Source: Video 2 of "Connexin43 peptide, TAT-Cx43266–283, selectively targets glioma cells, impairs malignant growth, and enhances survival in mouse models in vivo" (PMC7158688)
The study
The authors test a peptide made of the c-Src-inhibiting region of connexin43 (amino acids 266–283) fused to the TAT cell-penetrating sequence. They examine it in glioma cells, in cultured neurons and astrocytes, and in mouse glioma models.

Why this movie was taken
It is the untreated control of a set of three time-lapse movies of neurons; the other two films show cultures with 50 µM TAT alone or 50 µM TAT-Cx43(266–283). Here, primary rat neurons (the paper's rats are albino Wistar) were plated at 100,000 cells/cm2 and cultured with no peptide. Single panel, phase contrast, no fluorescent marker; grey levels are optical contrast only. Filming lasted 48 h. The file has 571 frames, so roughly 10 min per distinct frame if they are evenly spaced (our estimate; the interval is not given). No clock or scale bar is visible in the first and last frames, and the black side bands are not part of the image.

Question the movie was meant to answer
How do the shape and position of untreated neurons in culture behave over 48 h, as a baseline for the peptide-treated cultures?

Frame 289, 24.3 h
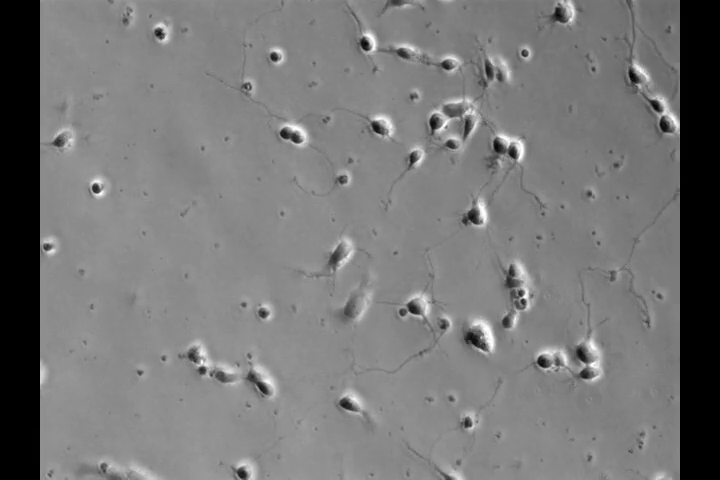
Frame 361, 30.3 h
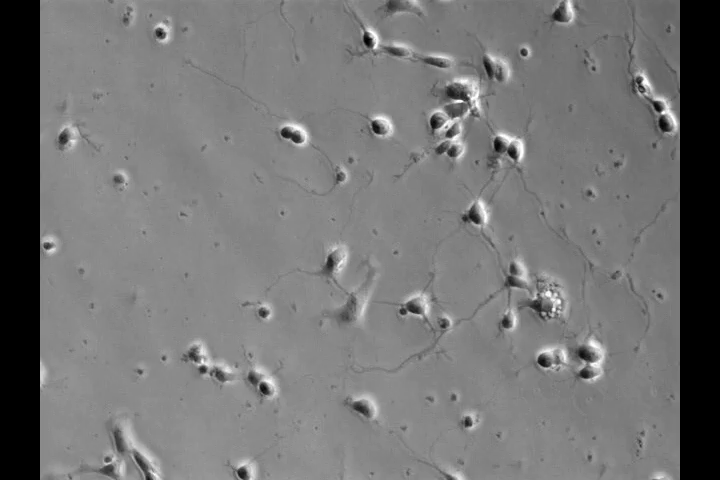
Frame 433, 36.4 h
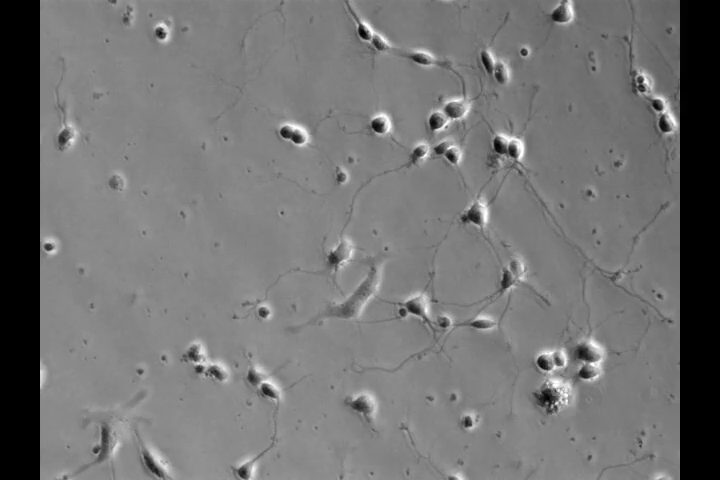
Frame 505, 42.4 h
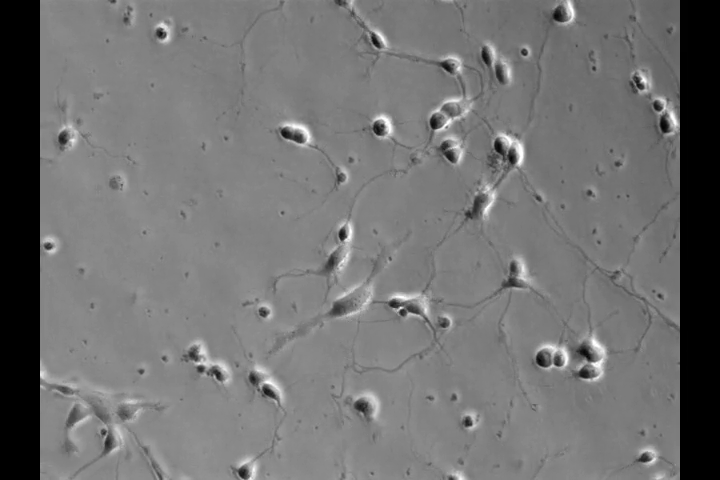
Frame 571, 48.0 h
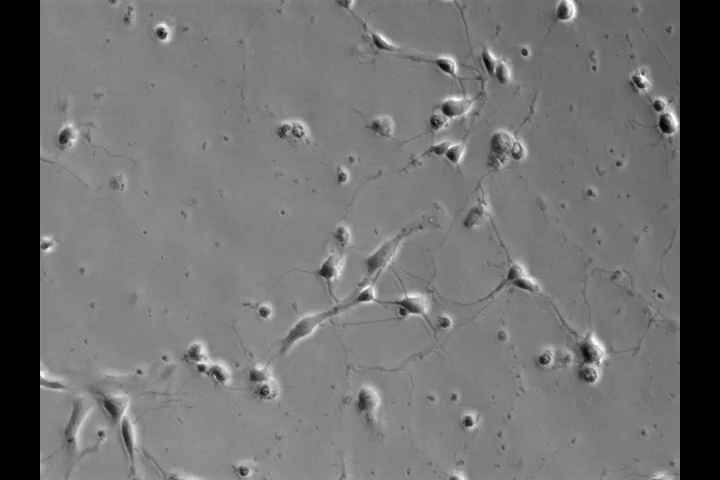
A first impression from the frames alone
Spindle cell repeatedly crosses a larger neuron and reverses direction. Seen: the small soma overlaps the multipolar neuron near 39.4-39.7 h, lies on its far side at 41.1 h and overlaps it again around 42.4-43.9 h. A probably identical small soma is later along the flat daughters. Contact neither stops nor captures it. Inference: bidirectional motility along bundled neurites, perhaps by switching the dominant leading process. Such back-and-forth passes over another soma are not explained by simple outgrowth and would confuse displacement-based baselines.

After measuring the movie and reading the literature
Small cell shuttles back and forth across neuron
In an untreated rat brain-cell culture, one small spindle-shaped cell moved back and forth along the same track, fully crossing a stationary neuron five to seven times before moving onto neighbouring flat cells; how it reverses is not known.

Late in the untreated culture one small spindle-shaped cell reaches a multipolar neuron from the right near frame 466. Between then and frame 555 its soma fully crosses the neuron five times by strict margins, seven by a looser one. The kymograph shows one unbroken trace: 895 px travelled for 117 px net, against 0.34 px per frame of jitter in stationary debris. Reversals number 10 to 18 depending on threshold. Half the time the cell overlaps the neuron, so the smaller reversals are the least secure. The first reader saw two or three passes and was right to look again.

Could the neuron itself have deformed, or two cells swapped? The small soma stands fully apart on the left at frames 489, 499-504, 509, 518, 528 and 541, while the uncovered part of the larger soma stays put. No second mobile soma was seen. Finally it moves along one flat daughter, turns, and reaches the other. Passing over, under or beside the soma cannot be distinguished.

What drives reversal is untested in the main, and the one test I could run went against the reader. Activity of the right-hand process follows rightward movement by one or two frames and does not anticipate it. The measure is crude, one-sided and open to contamination by the soma's halo, but switching of a leading process is not supported. Crawling along neurites in both directions remains my preferred reading; soma translocation between anchored processes is a serious rival. Cell type is unknown: many nuclei in the fixed cultures lack evident MAP-2.

Does it repeat? One cell in the TAT film passes a larger soma about four times by eye. In the peptide film one soma reverses but passes no other. That is two soma-passing cells in two of three films, from hand-picked regions; several other kymographs show mainly one-way runs. Nothing follows about treatment or frequency. Time is uncertain too: the 571 distinct frames do not fit 10 min for 48 h.

The source passages and figures opened report similar development and motility but no neuronal tracks. The nearest paper opened describes saltatory fibre-guided migration of embryonic cortical neurons (PMC2440755). What is left as new is repeated passage of one cell past another's soma, in two examples. This is a well-measured new case of a known kind. Net displacement would understate this cell's path nearly eightfold.

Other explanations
1) Soma translocation inside a bipolar cell whose processes stay anchored, or traction by neurites: about 30%. For: fixed track, activity follows the soma. Against: final move onto the daughters. The two mechanisms cannot be separated without a membrane label.
2) Two cells exchanging places: about 4%. One dark soma appears left, on, or right of the neuron in turn; none was seen in duplicate in non-overlap frames. A nuclear label is missing.
3) The larger soma or its nucleus deforming: about 4%. Against: the small soma is fully separate at 489, 499-504, 509, 518, 528, 541 and leaves for good.
4) Drift, focus, splicing: below 2%.
Lineage rival (independent of 1-4): glial precursor, about 35%. Forebrain cultures in 10% serum may be mixed; the adjacent flat cell divides near 533-540.

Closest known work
Nearest opened: PMC2440755, embryonic neocortical neurons migrating on fibres, saltatory, average 47-53 µm/h. Same: guided motion of dissociated cortical cells. Differs: no match for opposite, bidirectional, both directions or passed; so single-cell shuttling past a soma is what remains new.
Others opened: PMC3236753, interneurons moving in all tangential directions as a population; PMC7642122, nucleokinesis and leading processes in interneurons; PMC13538037, oscillating neurite growth in unpolarised neurons, no soma travel in passages read; PMC13542502, oligodendrocyte precursors moving faster in contact with neuroblasts. All read by keyword passages. Abstract only: PMC4245908. Reversal of migrating interneurons and precursors is background knowledge, not verified here.

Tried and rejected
Leading process anticipates reversal: the one-sided test went against it; my first draft misread the lag sign. Regular oscillation: no autocorrelation peak. Duplicate or blended frames: none found. The supposed background patch in a check gave a difference of 5.3 against 7.8 in the test region, so it was not a clean noise floor and is not used. Template matching of both debris bodies and the neurite crossing failed when the soma covered them (6-px search limit reached). Against generality: of ten hand-picked kymographs, several show mainly one-way runs (main A, S3 D, S4 B), and only three regions were checked in panels. No treatment comparison is possible with one field per condition. Nine searches found no report of shuttling past a soma; the search covers titles and abstracts only. Not run: nuclear, membrane or lineage labels; a census of moving cells; a left-side process test, because the neuron's dendrite overlaps there.

